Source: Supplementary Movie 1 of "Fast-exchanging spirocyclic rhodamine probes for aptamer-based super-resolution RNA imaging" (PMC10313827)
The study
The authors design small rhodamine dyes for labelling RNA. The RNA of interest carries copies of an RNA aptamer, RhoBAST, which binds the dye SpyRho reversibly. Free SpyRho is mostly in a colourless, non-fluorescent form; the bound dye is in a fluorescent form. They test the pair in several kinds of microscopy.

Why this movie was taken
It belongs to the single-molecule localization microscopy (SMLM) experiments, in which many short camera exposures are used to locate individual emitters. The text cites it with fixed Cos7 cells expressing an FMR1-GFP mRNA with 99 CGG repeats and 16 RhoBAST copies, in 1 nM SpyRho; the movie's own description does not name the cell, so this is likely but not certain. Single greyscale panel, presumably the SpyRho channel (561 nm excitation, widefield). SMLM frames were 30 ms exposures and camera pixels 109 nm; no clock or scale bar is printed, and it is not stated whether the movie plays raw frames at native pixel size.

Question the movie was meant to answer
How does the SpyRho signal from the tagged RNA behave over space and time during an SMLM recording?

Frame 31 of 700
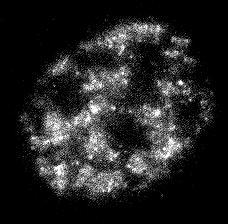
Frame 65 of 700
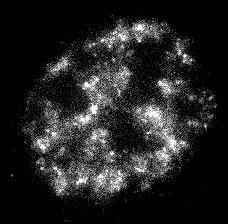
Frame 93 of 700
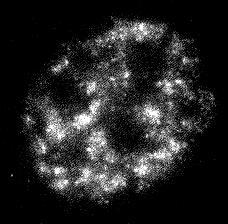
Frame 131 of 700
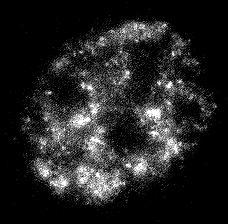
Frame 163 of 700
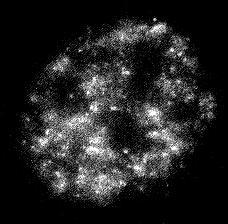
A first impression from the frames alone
A row of fixed single sites bridges the gap between two RNA-poor regions and lights up one bead at a time. Seen: an isolated point on the upper border is lit at what looks like the same place in frames 31-40, 160-163, 379, 419, 479-547 and 659-679, with dark or very weak intervals between. A second point to its right is lit around 160, 220, 320-359 and 499-517. A third, between them, is lit around 260-295. At about 140 several are lit together, and at 539 faint emission joins part of the row. The notes treated these as separate events; across the whole movie they form one persistent beaded arc, spaced roughly 0.7-0.8 µm if pixels are native. Inference: a few transcripts, or small transcript groups, are held in a thin channel between two excluded bodies, for example interchromatin space between two nucleoli or chromatin masses. Because the sites are isolated, they may be the best place in this movie to read single-transcript binding kinetics. Positions were judged by eye on contact sheets, so exact coincidence needs measurement.

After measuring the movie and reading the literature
Three fixed RNA spots between dark nuclear regions
In one nucleus, three small fixed spots of a disease-linked RNA lie in a row between two dark regions and flicker independently, as expected if dye comes and goes; the paper's own super-resolution figure of that nucleus already shows spots there, and each spot is broader than a single point.

This nucleus holds a network of CGG-repeat FMR1 mRNA with RNA-poor regions. The reader proposed that a row of fixed sites in the neck between two of them lights up one bead at a time and may report single transcripts. What follows concerns three sites in one nucleus; there is no second movie, no aptamer-free movie and no marker for the dark regions.

The fixed sites are real, three of three. Averaging gives three isolated peaks refound in every third of the recording, with drift of at most 0.14 px. Of 272 fitted events in the neck, 74% lie within 2 px of them, on 5.7% of the area. Neighbouring lines and void discs stay dark. Spacings are 0.92 and 0.80 µm.

"One at a time" is wrong. Two or three sites are lit 60% of the time, against 61% for independent traces.

Dye exchange is the likely cause of flicker, not a tested one. If each frame is 30 ms, the nucleus-wide correlation time is 0.57 s, 0.53-0.60 s across quadrants, and the paper's koff predicts 0.56 s. Two of three beads are faster (0.28 and 0.39 s), though within the 0.24-0.93 s scatter simulated for so short a recording. Untagged RNA is dark in the paper's live confocal control.

Single transcripts remain unsettled. Bead positions spread about 1 px (100 nm) per axis, more than in all 12 matching simulations of a fixed point, whose backgrounds were mostly darker than the neck. That favours several transcripts per bead. Against it, copy number depends on an unknown brightness unit: one choice gives 3-15, another only 1-2 at the published affinity. Clipped grey levels and unknown dye concentration in unpermeabilised cells prevent a decision.

A channel that aligns transcripts is not supported: aligned triples do not exceed shuffled expectation in any of four settings.

The source paper already displays the row. Fig. 6b is this nucleus and shows the puncta beside its diagonal, outside the zoomed boxes and without comment; Supp. Fig. 12i repeats it. Fig. 4, Fig. 7, Supp. Figs 13-15 and the movie description add no analysis of such spots. The movie was made because a reviewer asked to see blinking. Among other papers opened, Mango arrays show single tagged RNAs but not this RNA. What is left is small: per-spot traces, their independence and their breadth.

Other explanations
1. Each bead is one 16-aptamer transcript: about 30%. For: the 46.6-level brightness unit gives 1.1-2.1 transcripts at KD 34 nM. Against: spread near 1 px per axis (about 100 nm) beats all 12 point-source simulations; high duty. Untested: transcript FISH.
2. A channel or scaffold that lines transcripts up: about 10%. For: position along the neck. Against: alignment is not above shuffled expectation in 4 of 4 settings. Untested: no marker of the dark regions.
3. Dye photoswitching or bleaching rather than exchange as main cause of flicker: about 15%. For: authors concede a possible mix at 50 nM. Against: whole-nucleus correlation time near 1/koff. Untested: no change of dye concentration or laser power.
4. Nonspecific sticking or autofluorescence: about 5%. Against: void discs quiet, untagged control dark. No such control at SMLM settings.
5. Noise, drift, splicing: below 2%.
6. Mutually exclusive lighting: below 5%.

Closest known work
PMC10313827 (source, opened): nearest; same nucleus, puncta plotted in Fig. 6b and exchange kinetics measured in vitro. Left as new: only per-spot time traces, their independence, and their breadth.
PMC7062757 (opened in passages): Mango II arrays show single tagged RNAs as foci, with dye exchange; no CGG RNA, and blinking-based localisation only proposed.
PMC11101630 (opened in passages): RhoBAST structure; ascribes blinking for SMLM to fast exchange; no cell map of CGG RNA in the passages read.
PMC8533726 (search abstract only): qPAINT counting from binding kinetics, for GPCRs.
PMC7904788 (search opening only): CGG RNA toxicity; not compared.
Sunbul 2021, the first RhoBAST SMLM paper: seen only as a reference, not read.

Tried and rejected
Mutual exclusion: rejected. Drift: rejected. Repeated or spliced frames: none. Noise peaks: rejected. Special alignment: not supported in 4 settings; the first triple count of 23 had no null and was not used. My earlier estimate of 3-12 transcripts per bead: withdrawn, because a different brightness unit gives 1-2. Single-bead dwell as a test of koff: rejected as too imprecise over 21 s. Only odd frames were decoded, so events under about 60 ms were not measured.

